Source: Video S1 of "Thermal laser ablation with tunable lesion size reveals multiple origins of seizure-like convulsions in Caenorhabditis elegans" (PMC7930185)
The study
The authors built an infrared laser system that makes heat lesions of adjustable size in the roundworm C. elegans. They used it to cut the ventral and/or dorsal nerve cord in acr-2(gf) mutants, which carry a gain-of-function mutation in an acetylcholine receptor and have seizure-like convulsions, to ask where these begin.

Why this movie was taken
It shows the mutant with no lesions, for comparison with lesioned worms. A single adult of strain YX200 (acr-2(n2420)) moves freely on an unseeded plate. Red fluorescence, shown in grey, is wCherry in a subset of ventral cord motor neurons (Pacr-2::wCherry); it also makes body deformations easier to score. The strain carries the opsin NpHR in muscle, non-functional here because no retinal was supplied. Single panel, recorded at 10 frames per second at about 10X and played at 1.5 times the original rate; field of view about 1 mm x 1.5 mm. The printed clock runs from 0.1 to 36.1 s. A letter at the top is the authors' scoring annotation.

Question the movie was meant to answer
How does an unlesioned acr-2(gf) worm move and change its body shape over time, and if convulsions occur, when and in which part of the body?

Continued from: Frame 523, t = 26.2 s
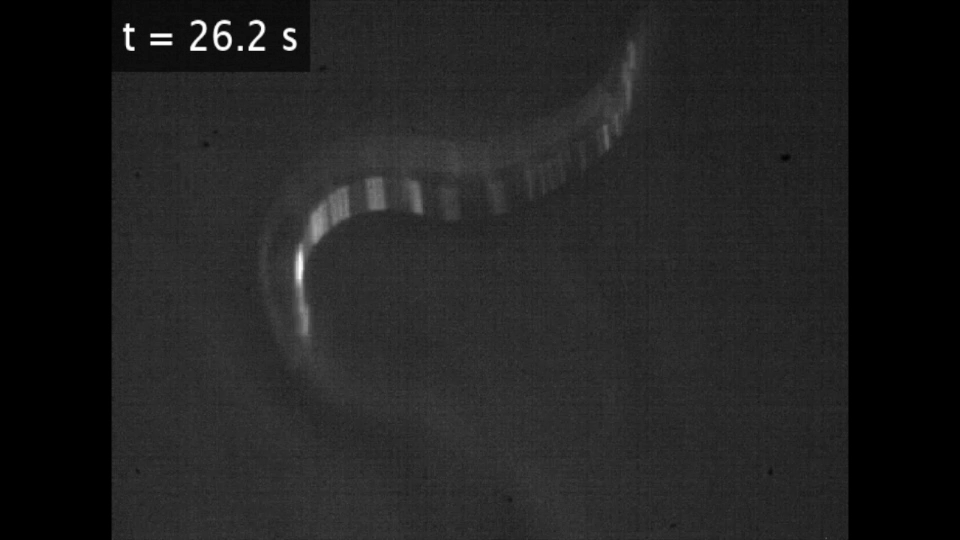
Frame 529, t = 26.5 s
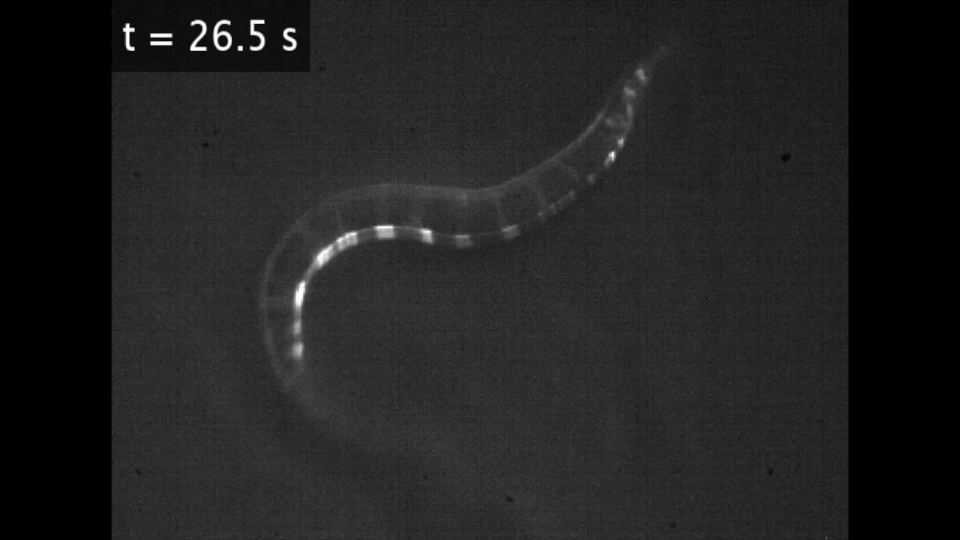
The circuit holds ordinary forward drive, and a fifth convulsion is now less likely to be hidden. Around 26.4 s the plate almost stops and the cell bodies, commissures and dorsal cord all resolve. Mid-trunk ventral cells keep their spacing to within a few percent, and the two ends do not converge, so muscle on both sides is not contracting together.

Neurons along the mid-trunk slide headward through the dorsal bend, while the head tip reaches forward. Tail neurons appear to follow, once the continuing plate motion, which smears the trunk again at 26.5 s, is allowed for. The ventral bend toward the tail and the dorsal bend ahead of it persist, so opposition between the sides is intact.

No score is printed about 7 s after the fourth episode began. This exceeds the earlier spacing of about 5–6 s, so the episodes probably depend on variable excitability rather than a strict clock, in line with other work that calls them stochastic [PMC3642046], though one longer interval is weak evidence.

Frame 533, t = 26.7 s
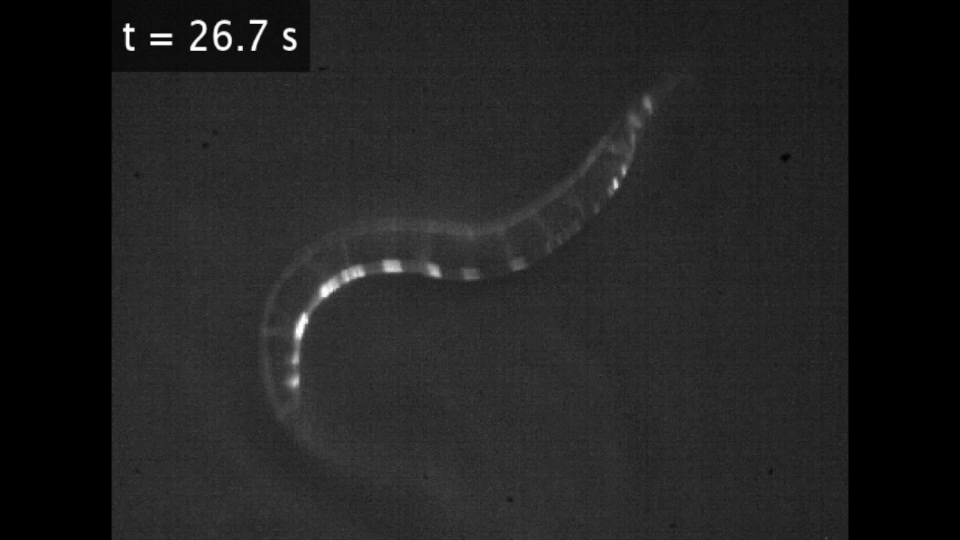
The motor circuit keeps driving slow forward crawling, and muscle on the two sides still opposes rather than contracting together. The plate moves again, displacing and smearing every neuron in one direction across the body's bends, and this eases by 26.7 s. Once that shared shift is allowed for, mid-trunk and neck neurons slide slightly headward along the existing bends, while those near the tail appear to advance a little less.

Ventral cells from mid-trunk to tail keep their spacing to within a few percent, and the ends do not converge as they did in the scored episodes. The tailward ventral bend and the dorsal bend ahead of it persist. No score is printed about 7 s after the fourth episode began, which adds slightly to the case for variable timing. The blurred dorsal cord gives little independent check on dorsal length, so only very weak shortening could be missed.

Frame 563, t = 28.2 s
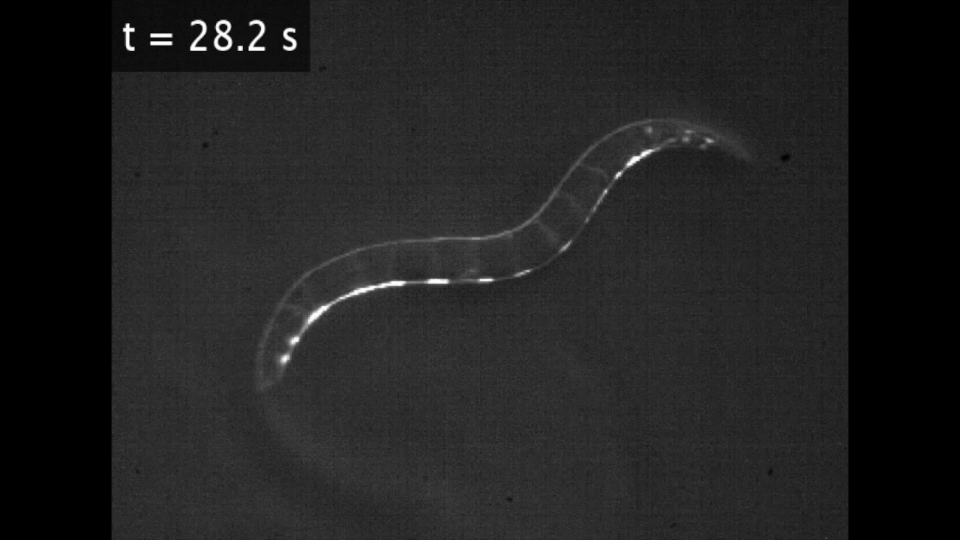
The motor circuit now drives steady forward crawling, with the cleanest alternation since the plate began moving. By 26.9 s the plate shift has ended and cell bodies, commissures and dorsal cord are resolved. Neurons then slide headward at an even pace, those in mid-trunk somewhat farther than those near the tail.

The head starts a new half-wave: having pointed forward, it swings ventrally, fastest between 27.5 and 27.9 s, while the dorsal bend behind it sharpens. Anterior ventral cells crowd together inside the new curve, fitting shortened ventral muscle there. Toward the tail the ventral bend opens and ventral cells spread apart by several percent. Muscle is thus shortening in one region and lengthening in another, unlike the shared shortening of a convulsion, though I cannot measure dorsal length well enough to exclude some general re-extension.

No score appears about 8.5 s after the fourth episode began, strengthening the case that convulsion timing varies. wCherry cannot show whether excitability is actually lower.

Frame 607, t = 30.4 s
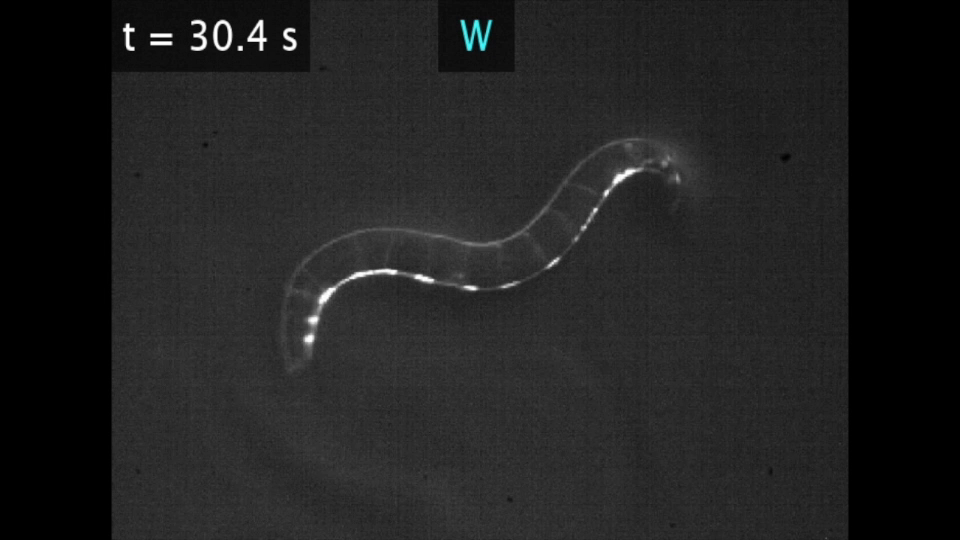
A fifth convulsion interrupts forward crawling between 29.3 and 29.7 s. Until then neurons slide headward, and the head's ventral swing gives way to a forward reach. The neck neurons are then pulled tailward while the rear ones are drawn headward. In the anterior trunk, ventral cells close up by roughly 15% and commissures also draw nearer, and in the rear trunk both sides are already about 9% shorter by 29.6 s, without deeper bends. This again fits co-contraction along the whole body.

By 30.1 s the body has rebounded tailward. Mid-trunk neurons shift back, the tail is pushed out, and the bends deepen, dorsal at mid-body and ventral toward each end. Anterior ventral cells respace as the neck retreats, but in the rear trunk the ventral side is now about 20% short and the dorsal about 6%, leaving the midline there some 12% short. One-sided bending is thus added while shared tension remains; a brief reversal could contribute to the slip. The worm is then nearly still at 30.4 s, except for the head curling further ventrally, with "W" still printed.

About 10 s separate this from the fourth episode, strengthening the case for variable timing rather than a fixed clock. Both ends have moved together once more, so the origin stays unresolved.

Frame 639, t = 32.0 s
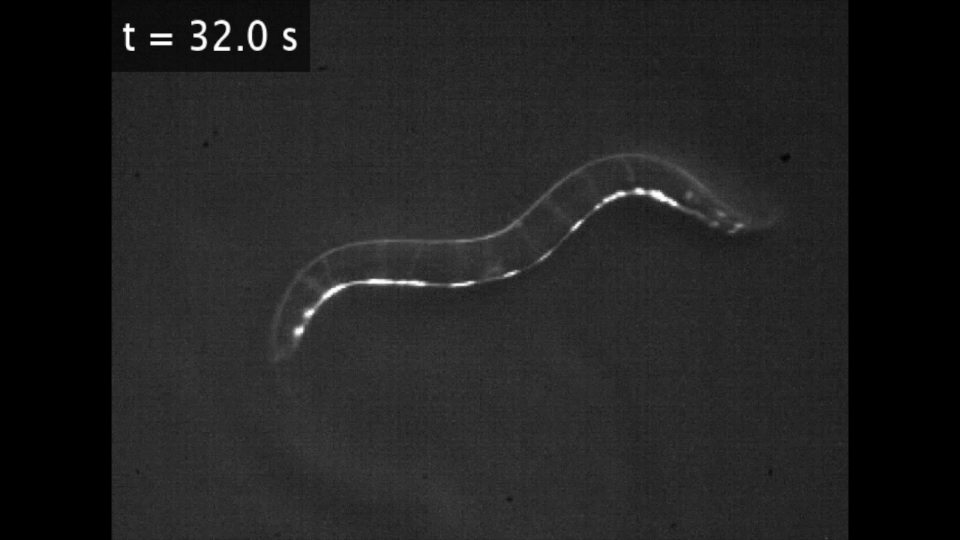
The fifth convulsion ends by itself, and forward drive recovers from the head backward. Between 30.4 and 31.2 s the head uncurls from its ventral bend and reaches forward, while mid-trunk neurons only creep and the rearmost ones barely advance. The trunk then slides headward through its bends, fastest after 31.6 s, and the tail follows last. In other work, B-class neurons sense bending of the region ahead and pass it backward, which could contribute to this order, though wCherry cannot test that.

Mid-trunk neurons advance about twice as far as those near the tail. From mid-body to tail, ventral cells spread apart by well over 10% as the ventral bend opens. The dorsal side opposite shortens by only about 3%, so the midline there lengthens by about 5%. Fading co-contraction thus adds to the straightening, and the trunk is still several percent short at 32.0 s.

The "W" goes at 31.5 s, again 2 s after it appeared, so it marks the onset and does not measure how long tension lasts.

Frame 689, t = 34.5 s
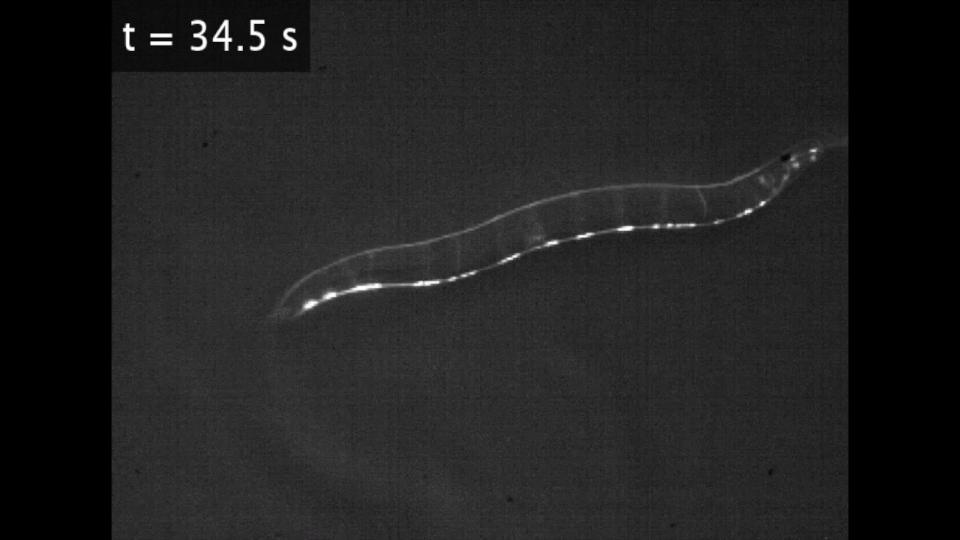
The motor circuit keeps forward drive and probably releases remaining tension after the fifth convulsion, so the trunk lengthens and straightens. From neck to tail, the ventral cord gains roughly 10%, and the clump of anterior ventral cells separates into distinct bodies. The dorsal cord changes little. Opening of the two ventral bends explains much of this, but alone it should shorten the dorsal side, so some shared re-extension, perhaps 5% at the midline, is likely.

Displacement again falls toward the tail. Neck neurons advance most and mid-body ones about half as far, while the rearmost mainly swing dorsally as the tail's ventral bend flattens. This looks like relaxation added to crawling, since pure undulation would carry the tail along its track.

After a brief stall at 32.9–33.3 s, the head swings dorsally by 33.7 s and starts a new dorsal bend behind it, showing that alternation continues. Progress slows after 34.1 s. No score is printed and the ends do not converge about 5 s after the fifth episode began.

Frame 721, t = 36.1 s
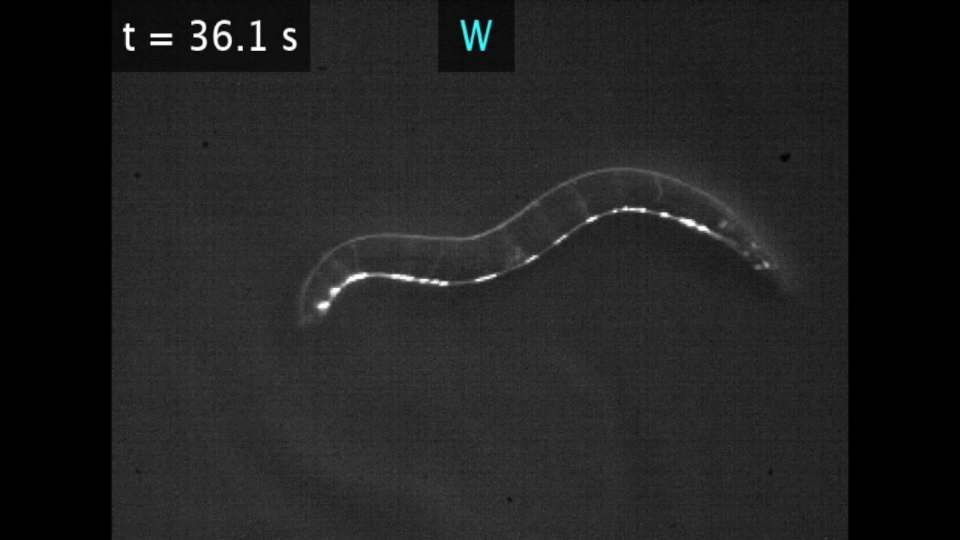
A sixth convulsion interrupts crawling between 34.7 and 35.1 s, a little over 5 s after the fifth. Intervals thus range from about 5 to 10 s, again suggesting variable excitability. Before it, neurons barely move. The head and neck are then pulled tailward while tail neurons are drawn headward, and every tracked part of the trunk shortens in the same first 0.1 s. By 35.1–35.3 s the ventral side is about 15% short and the dorsal 7–10%, fitting co-contraction with a ventral bias: the neck's dorsal bend is erased as the head whips ventrally.

By 35.5 s the bends deepen, dorsal in the rear trunk and ventral toward each end. Muscle is now shortened mainly on the inner side of each bend, but the trunk midline is still about 10% short at 35.5 s and 9% at 35.8 s, so shared tension persists beneath the bending. The head then extends within its ventral curl. Trunk neurons begin sliding headward again from about 35.5 s, perhaps recovering forward drive, and the "W" is still printed at the end.

All six scored episodes are "W". Both ends move together, so with intact cords the origin stays unresolved, which is why the lesions are needed.

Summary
Cholinergic motor neurons, marked by wCherry in the ventral cord, excite body-wall muscle, while GABAergic neurons, known from other work, relax the opposite side. Balanced, they give alternating bends. In acr-2(gf), excess excitation and weakened inhibition can let both sides contract together.

This worm mostly crawls slowly forward, its neurons sliding headward through bends that stay nearly fixed on the agar (7.3 s). Six convulsions interrupt it, scored from 2.0, 8.3, 14.3, 19.5, 29.5 and 34.9 s, with movement starting between about 0.4 s before and 0.1 s after each score. Each has two phases. First the trunk shortens within about 0.4 s as the rear is drawn headward and the neck stalls or retracts. Then the labelled trunk slips tailward and the bends deepen. The trunk midline shortens by about 10%, the ventral side by roughly 13–20% and the dorsal by less. Forward drive returns within one to a few seconds after the first five, but full length comes back more slowly, nearly four seconds after the second began. The sixth is unfinished when the movie ends. Whole-field shifts around 25–27 s are plate movement.

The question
The movie answers this well for when: brief, self-ending episodes at roughly 5–10 s intervals, separated by coordinated crawling (7.3 and 28.2 s). Six in 36 s is close to the 9 per minute reported for this mutant [PMC2787625]. For where, all six are scored "W", whole-body, and the movie supports it: in the best-resolved onsets (8.4–8.5, 14.1–14.2 and 34.7–34.8 s) all of the labelled trunk starts shortening within the same 0.1 s. The first and fourth are less complete, because part of the body was out of view. The origin is not resolved: the frame rate is too low, wCherry does not report firing, and shortening anywhere drags the tail. The "W" shows for 2 s in each complete episode after the first, so it does not measure duration.

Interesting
First, intervals vary, with one of about 10 s among others of 5–6 s. Excitability may recover after each discharge and then cross threshold variably. Confidence is low with six episodes in one worm. Long recordings of many worms, with calcium imaging of motor neurons, would test this.

Second, co-contraction has a ventral bias: the ventral side shortens more, the tail tips ventrally or loses its dorsal bend, and the head whips ventrally in the sixth. Ventral drive may be stronger, or posture and grip uneven. I am moderately sure of the pattern, not the cause. Calcium imaging of dorsal and ventral muscle, compared across starting postures, would help.

Third, the tailward slip follows shortening in all six episodes. Over-excited A-class neurons, which drive reversal in other work, could push the body back, or the worm may simply grip better toward one end. I am fairly sure of the slip, not the cause. Silencing A-class neurons in this mutant, and watching whether the slip disappears while shortening remains, would separate these.

